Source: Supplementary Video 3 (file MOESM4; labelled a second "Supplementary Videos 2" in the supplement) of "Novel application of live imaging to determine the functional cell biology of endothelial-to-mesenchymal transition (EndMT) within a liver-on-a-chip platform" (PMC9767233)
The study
The authors build a fluorescent reporter for EndMT, in which endothelial cells lose endothelial traits and gain mesenchymal ones, and use it to image human liver sinusoidal endothelial cells (LSECs) live in a two-channel chip, with HepG2 hepatocytes across a porous membrane.

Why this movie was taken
It demonstrates single-cell tracking in a NASH-like (fatty liver disease) setting. The chip was perfused for 48 h before imaging with palmitic and oleic acid (0.3 and 0.6 mM), TGFβ2 and TNFα. LSECs carry CNN1-Rep (green, eGFP from the calponin-1 promoter, reporting EndMT) and constitutive RFP (red). One field, merged with a grey channel, probably brightfield. Coloured lines and arrowheads appear to be software tracking overlays, not cell structures; their colour code is not explained. Z-stacks about hourly for 24 h; no clock printed. Scale bar 200 µm.

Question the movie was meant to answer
How do CNN1-Rep-positive and RFP-positive LSECs in the same field compare in distance, displacement and velocity?

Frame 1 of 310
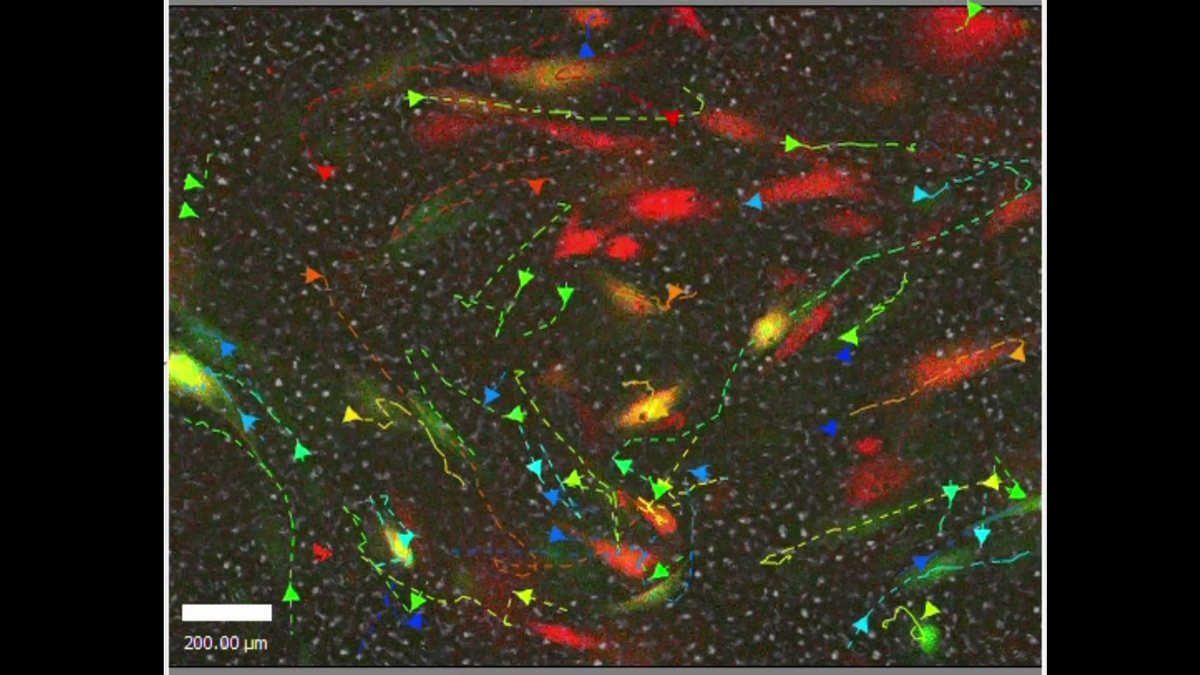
Human liver sinusoidal endothelial cells (LSECs) line the liver's capillaries as a thin, fenestrated sheet, exchanging solutes with hepatocytes and keeping nearby stellate cells quiescent. Here they share a chip with HepG2 cells across a porous membrane, whose pores probably make the pale speckle. After 48 h of fatty acids, TGFβ2 and TNFα, the LSECs are in a NASH-like setting. In other endothelia, TGFβ2 acts through SMADs to raise mesenchymal and contractile genes, and TNFα/NF-κB signalling weakens junctions and can reinforce that shift. Calponin-1 binds actin in contractile cells, so CNN1-Rep marks cells that have switched on this part of the program.

The population is already mixed. Many LSECs show RFP alone, several carry both signals, and a few long, thin cells show mainly CNN1-Rep, so the cells have responded unequally or at different times. Stable eGFP may also record past promoter activity. Many labelled cells are spindle-shaped and separated, with no continuous labelled sheet, which fits loosened contacts, although unlabelled neighbours could fill the gaps. Some RFP-only cells are elongated too, so shape alone does not identify EndMT.

The test is whether reporter-positive cells migrate differently. The tracks drawn here are software output; this single frame shows no movement.

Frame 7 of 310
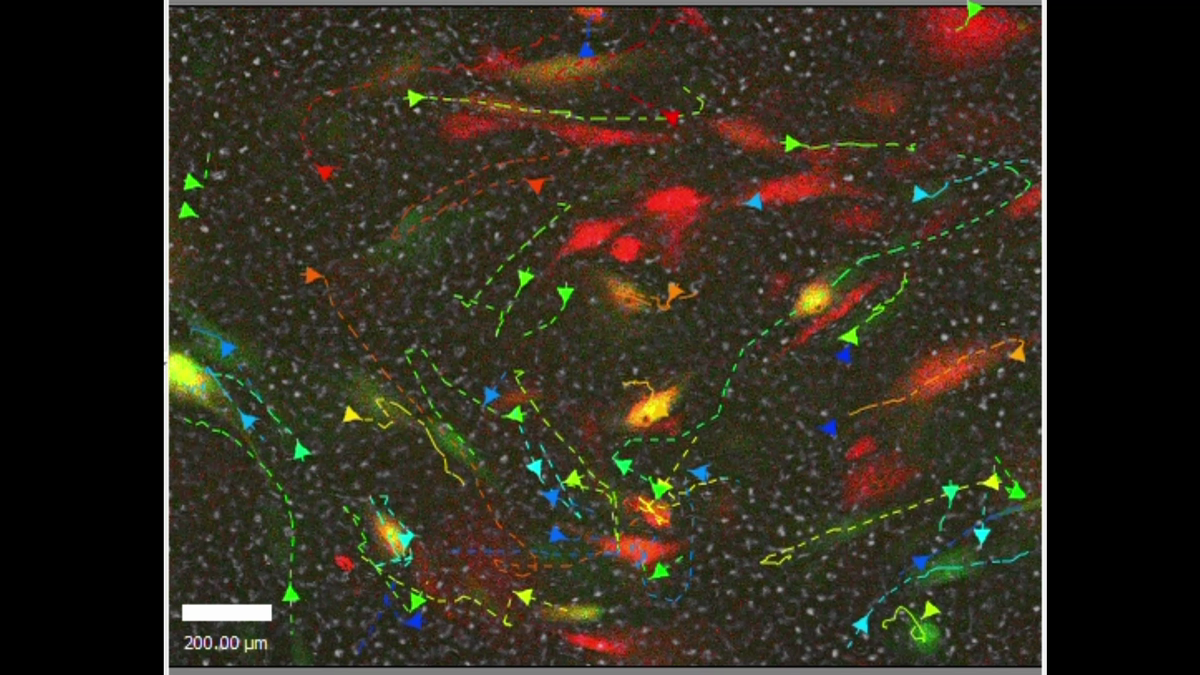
LSECs are migrating as individuals, and in this step CNN1-Rep status alone does not predict how far they go. One compact, dual-positive cell travels roughly 120 µm along its drawn track, while two other dual-positive cells nearby barely move. Those near-stationary cells argue against drift of the whole field. The RFP-only spindle beside the mover shifts the same way and becomes longer and thinner, so both may be following a shared cue, such as matrix alignment or contact with each other. Near the lower edge, a thin, mainly CNN1-Rep cell straightens and probably shifts even further, about 180 µm, although it also looks brighter and more RFP-rich, so its identity is less secure.

RFP-only cells are also remodelling. In the central cluster, one cell extends a broad process and its neighbour stretches into a spindle, probably through actin-driven protrusion and new adhesions.

The cells hold still and then all change at once because each stack is replayed over several frames. If this is one hourly interval, the fastest securely followed cell averaged about 2 µm/min, quick for endothelium. Reporter brightness shows no clear switch-on.

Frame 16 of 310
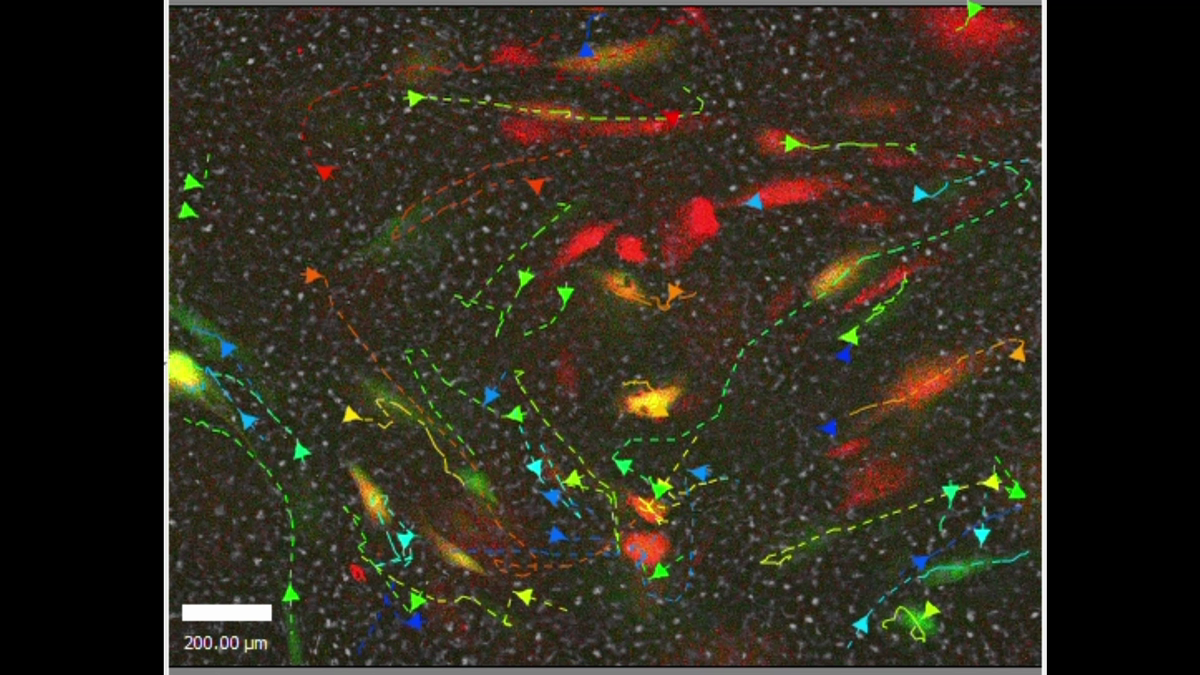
LSECs keep crawling and switching between compact and stretched shapes, so rounding here is a passing phase of movement rather than a fixed identity. The dual-positive mover goes about 80 µm further along its path and re-spreads into a spindle. Its CNN1-Rep signal looks dimmer, most simply because the cell is thinner, since stable eGFP is unlikely to vanish in one step. Its RFP-only neighbour keeps pace on a parallel line, which strengthens the shared-cue idea. In the central cluster, one RFP-only cell shifts its body about 70 µm and leaves a process behind, as expected when adhesions at the rear release slowly. The two slow dual-positive cells stay put, though the brighter one reorients, so reporter status still does not sort fast from slow.

Toward the lower left, one compact dual-positive cell is replaced by two aligned spindles. That could be division, but a neighbouring reporter-positive cell has disappeared and may have moved in; hourly sampling cannot separate these.

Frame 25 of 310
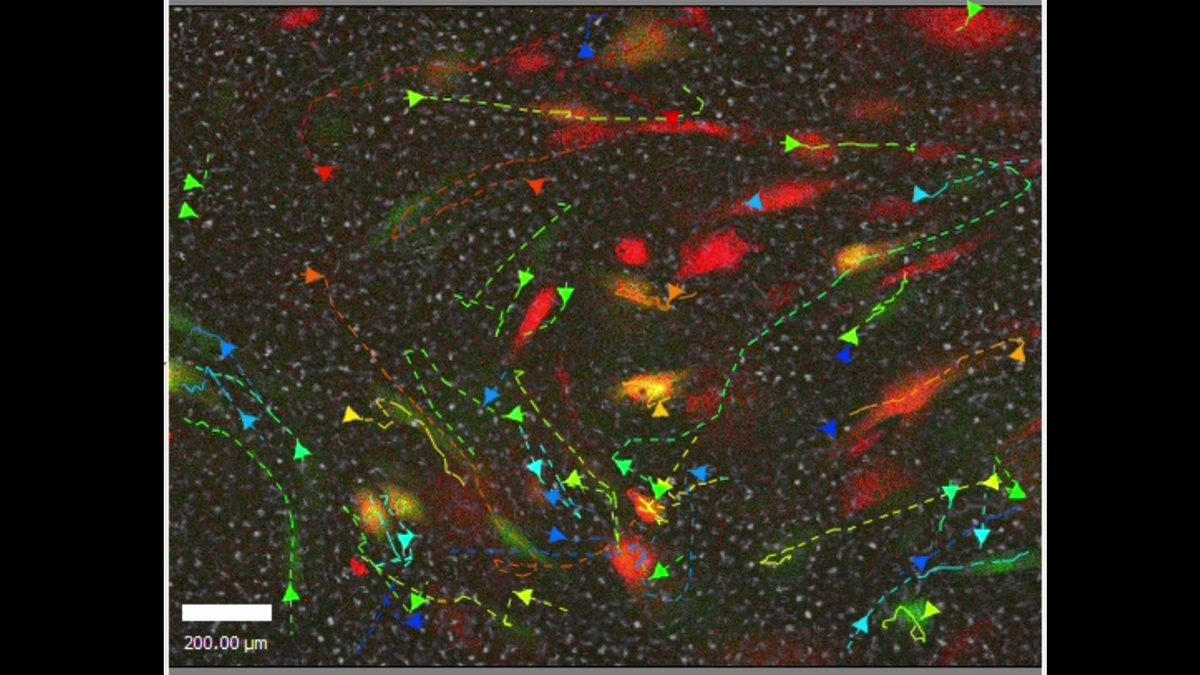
LSECs without detectable CNN1-Rep now make the longest moves, so a cell need not have switched on this reporter to migrate fast. In the central cluster, one RFP-only spindle seems to leave its neighbours and reappears about 200 µm away, aligned with its direction of travel. That is fast enough for one hourly step that a swapped identity is possible. The rounded RFP-only cell beside it hardly moves. The one that trailed a process has pulled it in, shifted about 90 µm and re-spread broadly, consistent with rear release followed by new adhesions.

The dual-positive mover advances only about 50 µm and becomes compact again, while its RFP-only neighbour stretches well ahead; any shared cue sets direction more than pace. The two slow dual-positive cells remain nearly in place.

At lower left, two compact dual-positive cells now sit side by side. Either the two earlier spindles converged, or one divided and the other moved on. No RFP-only cell clearly gains CNN1-Rep.

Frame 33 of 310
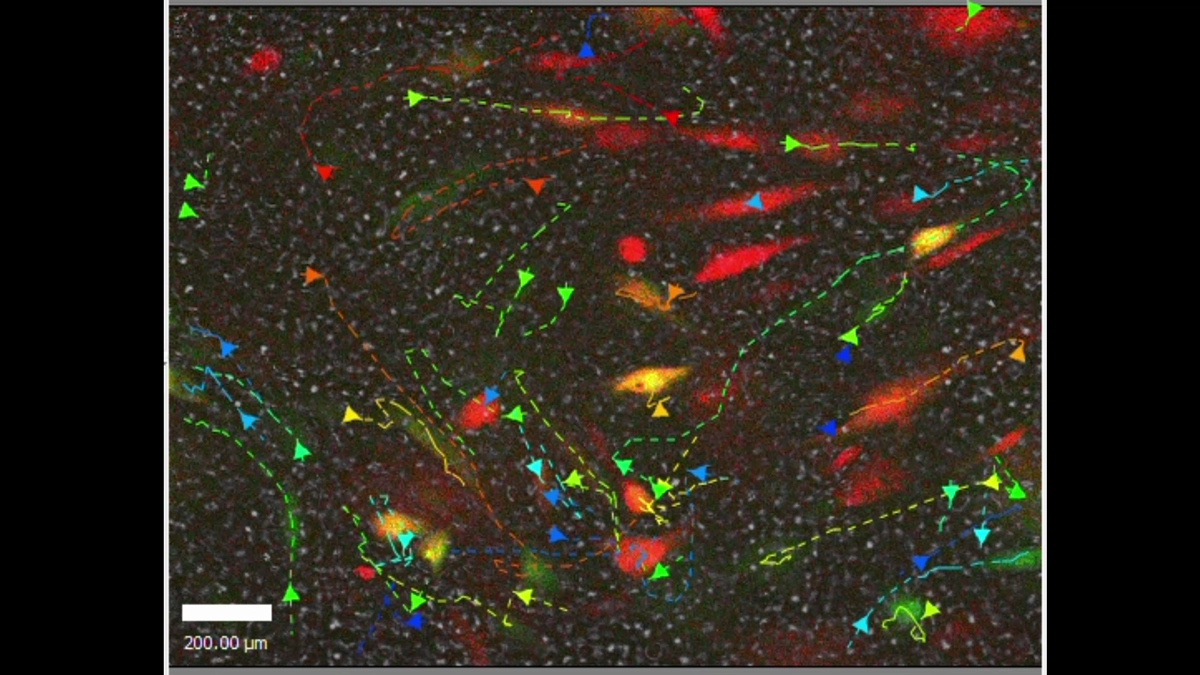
LSECs from both reporter classes now take long steps, so motility here depends more on each cell's current state than on CNN1-Rep status. The dual-positive mover makes its longest advance yet, about 170 µm along its track, and catches up with its RFP-only neighbour. It ends compact, with both CNN1-Rep and RFP brighter. That paired rise supports the earlier thickness explanation over promoter switching.

The fast RFP-only spindle probably continues too. A rounded RFP-only cell appears about 240 µm ahead, in line with its long axis, which strengthens the earlier identification, though a swap remains possible at this sampling. The broad RFP-only cell in the central cluster narrows into a tapered spindle, as polarised cells do when they retract side protrusions.

The two slow dual-positive cells still hold position, although the brighter one tapers, so reshaping does not require travel. At lower left, the paired dual-positive cells separate, consistent with brief contact between independent cells, though an earlier division is not excluded.

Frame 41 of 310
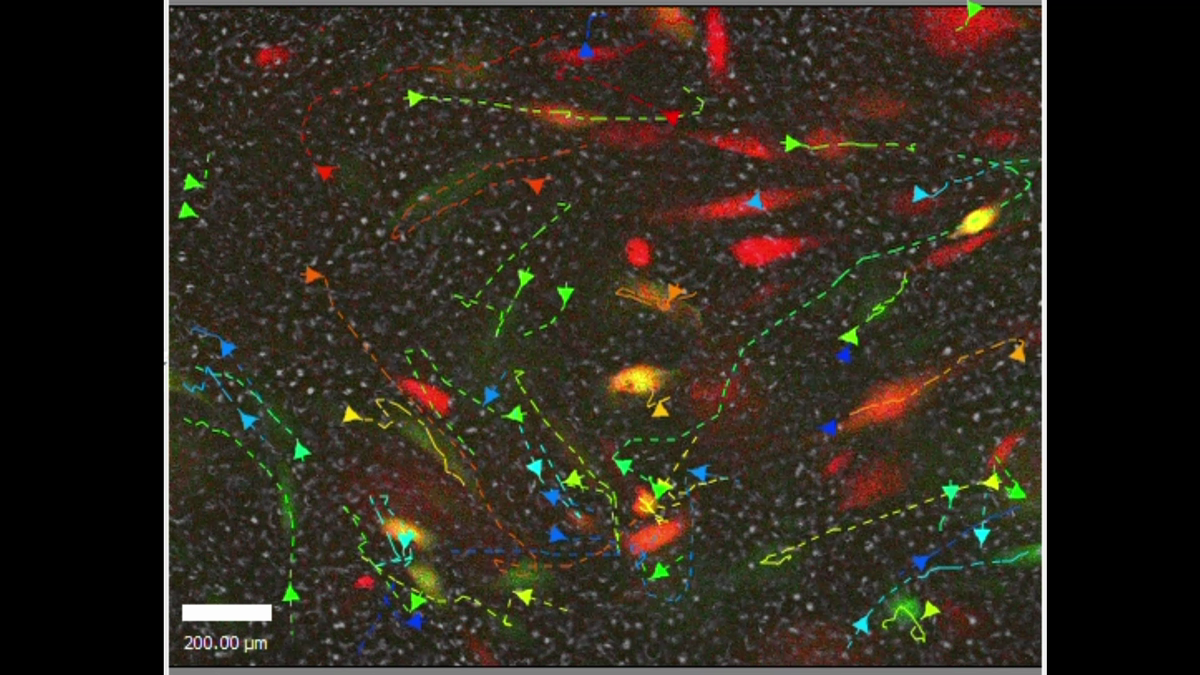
LSECs in both reporter classes keep travelling while others only reshape, and moving cells again mix compact and stretched forms. The dual-positive mover goes about 105 µm further and pulls ahead of its RFP-only neighbour, which barely moves. Their pairing therefore looks like a shared path, such as aligned matrix, rather than coupled migration. The mover is compact and bright in both channels, with CNN1-Rep relatively stronger; rounding or detector saturation could explain this as well as promoter activity.

The fast RFP-only cell advances about 120 µm and lengthens again, which suggests repolarisation, though it has slowed by about half. In a second, lower-central cluster, a broad RFP-dominant cell draws in its margins and becomes a compact oval, shifting about 50 µm. Its small neighbour carries weak CNN1-Rep along with RFP, as it did before. It looks more mixed here mainly because a drawn track covers much of it, so I do not read this as the promoter switching on.

The brighter slow dual-positive cell retracts its taper with little net travel, probably through local loss of adhesion.

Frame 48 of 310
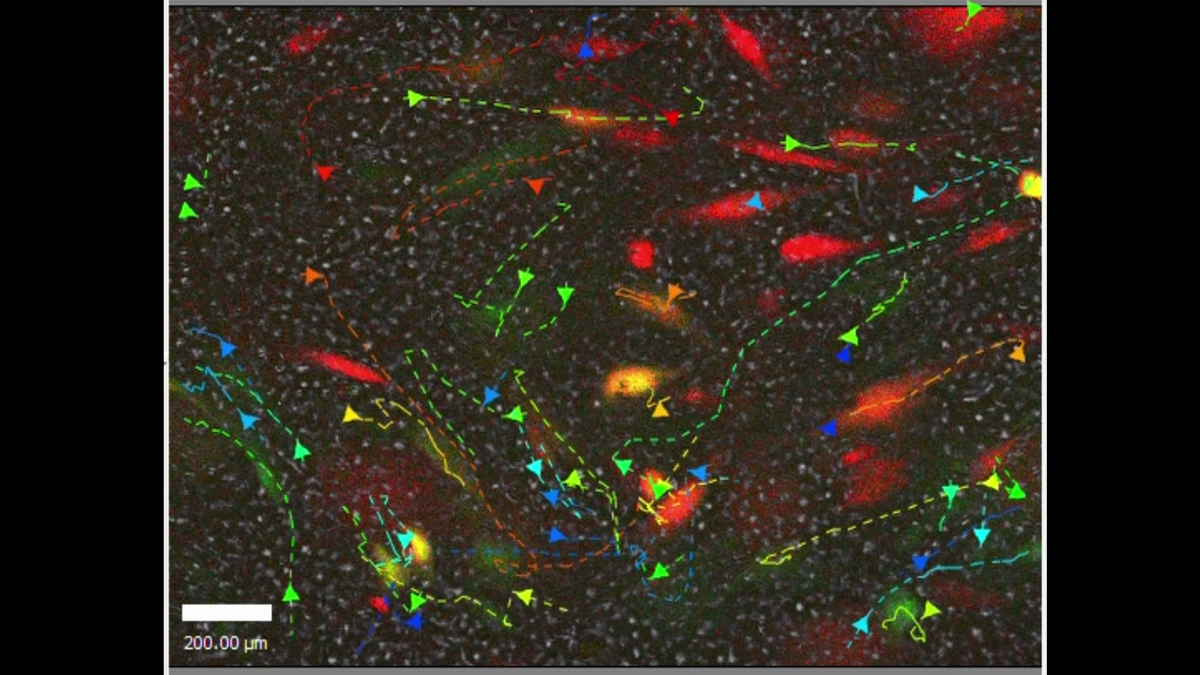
LSECs keep migrating regardless of CNN1-Rep status, and the leading mover in each class makes a long step. The dual-positive mover travels about 140 µm and reaches the edge of the field, which cuts off part of it, so its true step may be longer. Its RFP-only neighbour starts moving again, following about 75 µm along the same line, which fits a shared path with independent stop-and-go timing.

The fast RFP-only cell speeds up again, shifting about 185 µm and stretching into a spindle at least 160 µm long, probably as protrusion outruns rear retraction. An RFP-only cell in the central group advances about 100 µm, while the long spindle beside it shortens almost in place. The slow dual-positive cells remain parked.

In the lower-central cluster, the compact RFP-dominant cell moves about 85 µm and meets its small neighbour, which keeps the same weak mix of CNN1-Rep and RFP, so contact brings no visible reporter change. The lower-left dual-positive cells come back together, so their contact is recurrent rather than a single brief encounter, assuming the same pair.

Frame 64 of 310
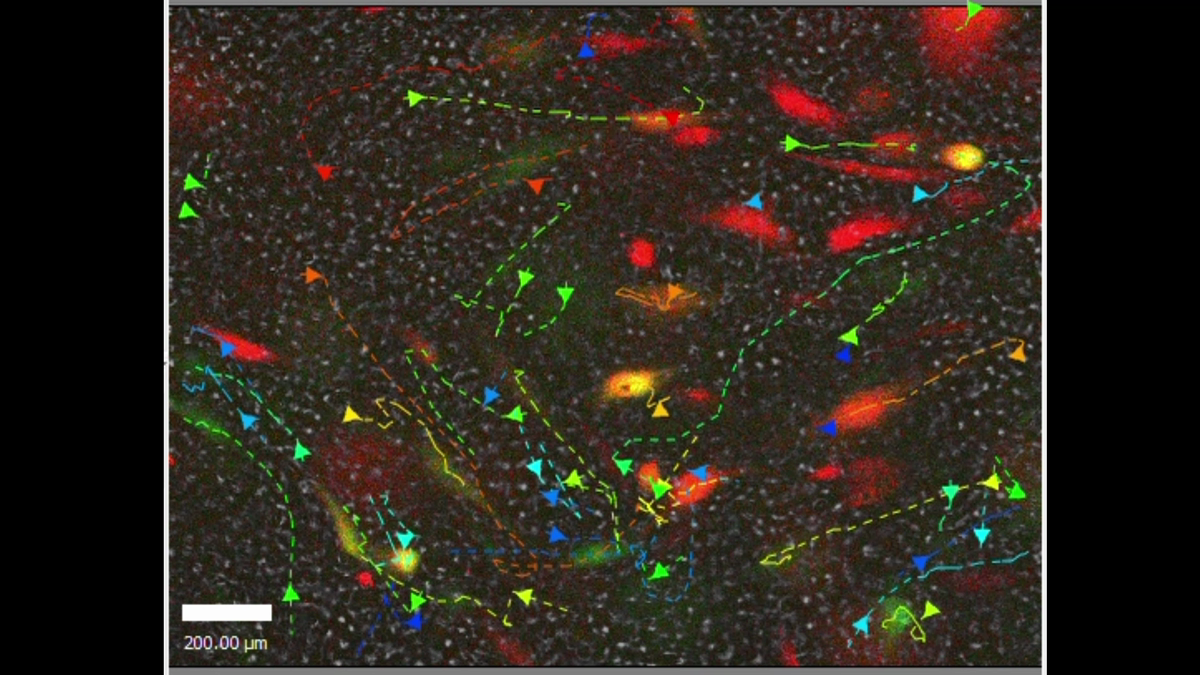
The dual-positive LSEC reverses at the edge of the field. It comes back about 55 µm, then about 110 µm more, still compact and bright. Reversal needs a new front, probably set up by repolarised Rac/Rho and actin activity; an encounter with an unseen cell could have triggered it. RFP-only cells on its old path keep going forward, so any shared cue guides the axis more than the direction. The turn adds distance while cutting displacement, which is why the two must be measured separately.

Both classes still hold fast cells across these two stacks. A mainly CNN1-Rep cell near the lower centre travels about 215 µm in all, roughly 180 µm of it in the later step, while the left-hand RFP-only spindle covers about 240 µm in two nearly equal steps. One therefore moves in a burst and the other steadily. The brightest parked dual-positive cell hardly moves.

The lower-left dual-positive pair parts again as one cell draws out into a long spindle, so their contact is reversible.

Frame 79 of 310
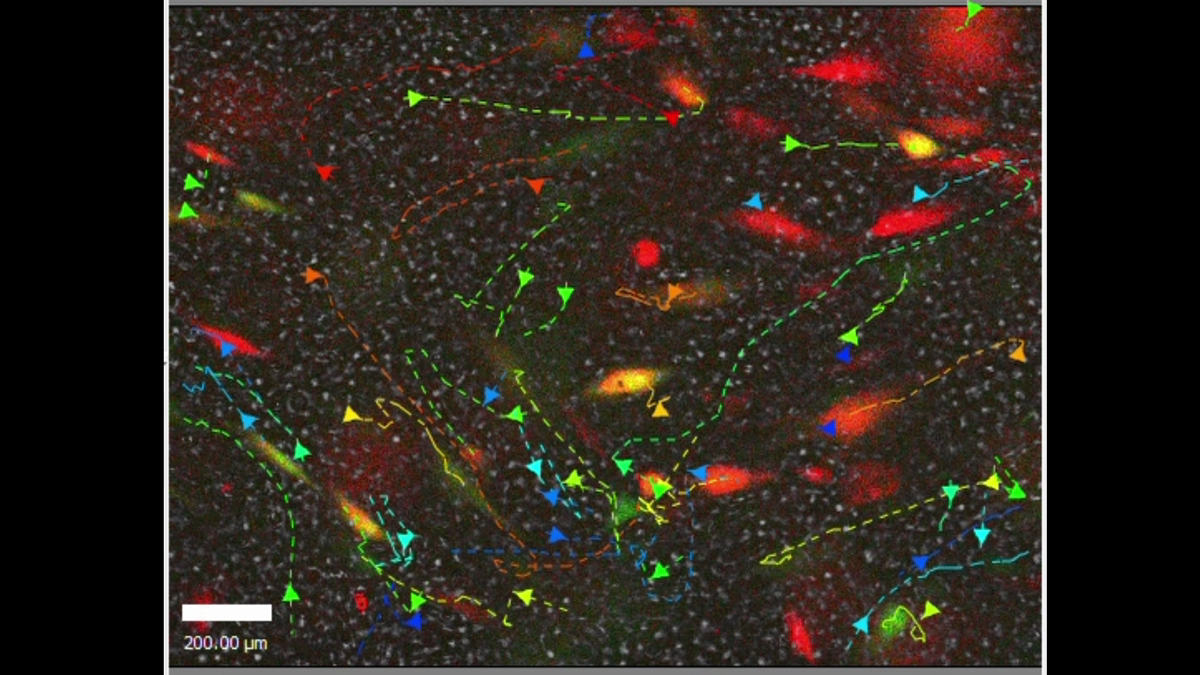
LSECs now travel both ways along the same line, which strengthens the idea of a shared axis without a shared direction. The reversing dual-positive cell keeps going back, about 95 µm and then only about 30 µm, becoming slightly tapered as it slows. Beside it, a thin RFP-only spindle glides past the opposite way, probably by more than 150 µm. Such opposite traffic argues against drift or one strong attractant gradient; aligned matrix, as in contact guidance, remains a guess.

At lower left, the dual-positive pair heads up the same diagonal in single file. The leader goes roughly 225 µm and the follower about 140 µm over the two stacks, re-spreading from compact to spindle, if identities hold. The leader might instead be a CNN1-Rep cell from the nearby field edge.

The lower-centre CNN1-Rep cell slows and compacts, while the RFP-dominant cell of the lower-central cluster slides about 80 µm and leaves its small neighbour, another contact that does not last. The brightest parked dual-positive cell elongates slightly in place. Fast and slow phases still occur in both classes.

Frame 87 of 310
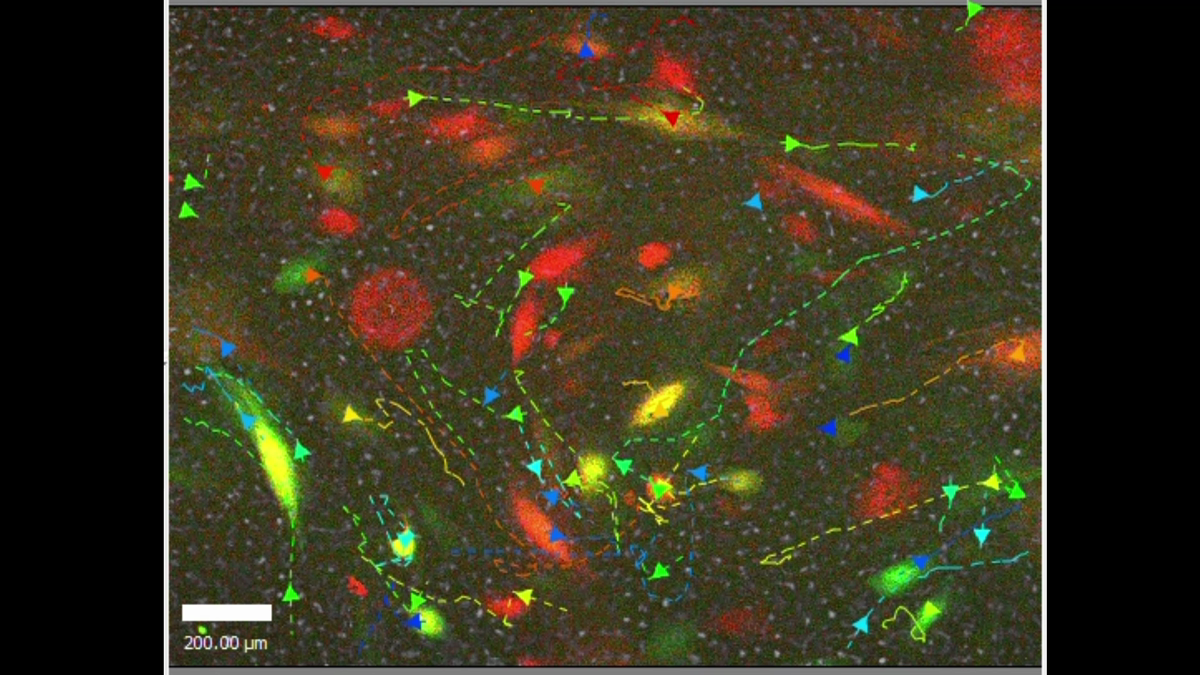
The LSEC population looks rearranged all at once, which points to a replay restart rather than a sudden burst of migration. The cell-free background, which had fallen slowly through the earlier stacks, jumps back above its starting level, as expected if the loop returns to less-bleached, earlier images. Cells in both reporter classes change position, and one RFP-only cell at the right would have to cover about 385 µm along its track, over 6 µm/min in one hour and implausibly fast for endothelium. I would not calculate speeds or infer direction here.

The slow cells identify the same field. The small, round central RFP-only cell differs in position by only about 15 µm, and the brightest parked dual-positive cell by about 85 µm, with its long axis turned. If this is the beginning of the recording, those are nearly their whole net displacements, so low displacement lasts in both classes.

A bright CNN1-Rep spindle lies along the left-hand edge where none was visible just before, and other CNN1-Rep cells look brighter. With the restart and raised background, this is not promoter activation. Both compact and spindle-shaped cells are present at both ends of the gap.

